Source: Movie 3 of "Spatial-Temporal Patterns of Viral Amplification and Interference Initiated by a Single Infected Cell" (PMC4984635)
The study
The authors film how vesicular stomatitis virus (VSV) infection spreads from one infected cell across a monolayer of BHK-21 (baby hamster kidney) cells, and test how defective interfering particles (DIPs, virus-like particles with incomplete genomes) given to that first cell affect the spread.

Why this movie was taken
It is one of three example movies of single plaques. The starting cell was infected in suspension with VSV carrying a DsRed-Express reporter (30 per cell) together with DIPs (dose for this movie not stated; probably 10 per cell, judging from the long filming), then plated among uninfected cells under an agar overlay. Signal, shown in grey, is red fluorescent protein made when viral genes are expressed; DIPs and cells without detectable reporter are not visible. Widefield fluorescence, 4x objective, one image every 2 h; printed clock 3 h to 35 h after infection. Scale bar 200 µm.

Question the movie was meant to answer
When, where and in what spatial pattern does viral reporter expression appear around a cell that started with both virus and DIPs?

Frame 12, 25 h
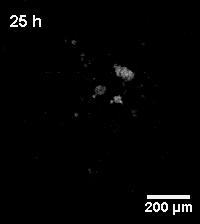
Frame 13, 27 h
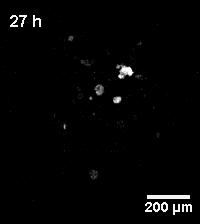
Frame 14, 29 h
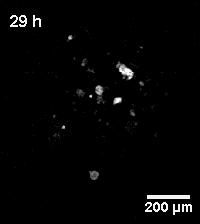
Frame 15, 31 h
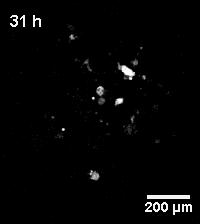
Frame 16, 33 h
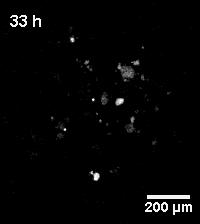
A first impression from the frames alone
Small compact reporter bodies outlive the large bright cells beside them. Two fates seem to coexist. The large sources brighten and then lose nearly all reporter within 2 h. Bodies only about 13 µm across become intense and stay so for 6 h or more. The one beside the third source is faint at 25 h, sharp by 29 h, and unchanged when the third source disappears at 33 h. About 13 µm is close to the expected size of a rounded BHK-21 cell, so these may be whole condensed cells whose membrane stays closed (apoptosis-like), while the large sources lyse. Apoptotic fragments or fluorescent debris are alternatives. A cell that keeps its contents may release progeny differently from one that ruptures, and the virus-to-DIP ratio might bias the choice. The notes treat loss of signal as the general end point and do not address these persistent bodies.

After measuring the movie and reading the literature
Some infected cells go dark; small specks linger
In one sparse virus plaque two or three tiny bright specks stayed lit for 6 to 8 hours while three of four large glowing sources went dark, but other tiny specks also faded and a crowded plaque from the same study shows small objects lasting no longer than large ones, so ordinary asynchronous cell death and debris explain it best.

When VSV kills a hamster kidney cell, the cell rounds, shrinks and finally breaks or lifts off. Does this sparse plaque show two fates, with large bright cells rupturing and small condensed ones staying intact?

The evidence against comes first. Tracking every bright object, compact bodies are lost too: 4 of 9 by strict tracking, or 2 of 7 if two of them merely moved, against 3 of 4 large sources. That difference is not significant. In the normal plaque, small objects do worse: 5/28 and 29/278 two-hour steps end in abrupt loss at 14 µm or less and 14-20 µm, against 16/303 and 12/217 for larger ones. Six hours after 17 h, 62% of 16 isolated objects up to 16 µm kept a bright spot, no better than chance (68%), against 97-98% of 76 larger ones. Crowding weakens this test, but it gives the claim no support.

What is real is narrower. Body A, 10-13 µm wide, brightens from 23 h and holds its signal from 29 to 35 h, while the adjacent disc loses over 95% of its signal between 31 and 33 h. Body B and a top-left body also last at least 6 h. The outlier is misdescribed: it is 30-40 µm wide, as bright as the discs that vanish, and younger. The right disc also stayed bright for 6 h before vanishing, and the big patch faded over 4 h, not 2 h.

The best explanation is asynchronous cell death with debris, plus later-infected cells that the movie ends too soon to see die. One collapsing patch leaves a 17 µm residue, and the small bodies carry about one-sixth of a disc's signal. Some facts resist this: body A was lit before its neighbour vanished, and whole cells rarely shrink to that size in the normal plaque (4% of 27 tracks). It may simply be a small separate cell or fragment.

Rupture, apoptosis, detachment and any DIP influence are untested: there is no nuclear, caspase, membrane or DIP signal. The reporter's name, DsRed-Express-DR, suggests a short-lived protein, so lasting signal could mean continued synthesis or halted degradation; that is inference.

The paper does not discuss these bodies. Fig 2 shows them at 35 h without comment, Figs 1, 3, 4, 5 and 10 average them away, and the model assumes negligible death. Retained versus abruptly lost reporter is described for poliovirus, and VSV M protein rounds and detaches BHK cells. What remains is an ordinary example.

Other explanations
Fragments shed from or left by larger cells: about 50% for at least some bodies (overlaps with the main explanation). For: 1 of 3 lost large sources leaves a visible compact residue, a 17 µm spot at the patch's NW corner at 35 h; small bodies hold about one-sixth of a disc's flux (1,500 vs 9,000). Against: body A is separate and visible from 23-25 h, before its neighbour's loss.
Whole condensed closed (apoptosis-like) cells: about 30% for body A or B, about 5% as a distinct size-defined fate. For: 3 stable, round bodies; a destabilised reporter staying lit implies continued synthesis or stopped degradation. Against: 2/7 to 4/9 compact bodies lost; low flux; no advantage in the normal plaque.
Age and end of film: about 60% contributes. For: the outlier; right disc lit to 33 h. Against: body A was lit as early as the disc it outlived.
Detachment or movement rather than rupture: about 25% of losses. Not testable without transmitted light. The blob below the left disc is visible from 29 h, before the disc's loss, so is not that disc relocated.
Debris unrelated to infection: <5%; bodies brighten with the infection and are absent before 23 h; no uninfected well to test.
Clipping or compression as the whole cause: <10%; unclipped flux also falls >25-fold.
DIP ratio decides fate: <3%; DIPs invisible, untested.

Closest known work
Nearest opened: PMC8100109, single poliovirus-GFP-infected cells fitted as lysing (signal rises then drops) or not lysing within 24 h. Same: retained versus abruptly lost reporter. Differs: different virus, isolated cells, no body size.
PMC11598947 (opened): poliovirus-GFP, reporter lost at lysis; lytic and non-lytic spread. Differs: nanowells, 30 min frames, membrane-independent dye.
PMC4474437 (opened): VSV M proteins cause BHK cell rounding, detachment and eventual death, without hygromycin permeabilisation. Differs: transfection, fixed times, no fate tracking.
PMC5600374 (passages opened): VSV with labelled DIPs; no account of lasting bodies in the passages read; sharp fluorescence jumps were discarded as fusion or tracking errors.
PMC3499822 seen in search only, not opened.
Left as new: only that both outcomes are visible in single VSV plaques of this data set; nothing on cause or size.

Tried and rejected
My first draft counted 0 of about 3 compact bodies lost; a systematic track of every bright object gave 2 of 7 to 4 of 9, so I withdrew that count. Counts in a check repeat objects across frames and split the big patch into several peaks; I reduced them to unique objects by hand. Density-matched rotation null was too high (0.4-0.9) early in the normal plaque; repeated with isolated objects and a 12 px shifted null and linked tracks. Fixed-threshold area rejected as a size measure. Reading all losses as lysis rejected: no marker. Positive control for the loss measure: the left disc, right disc and patch are all detected as lost.

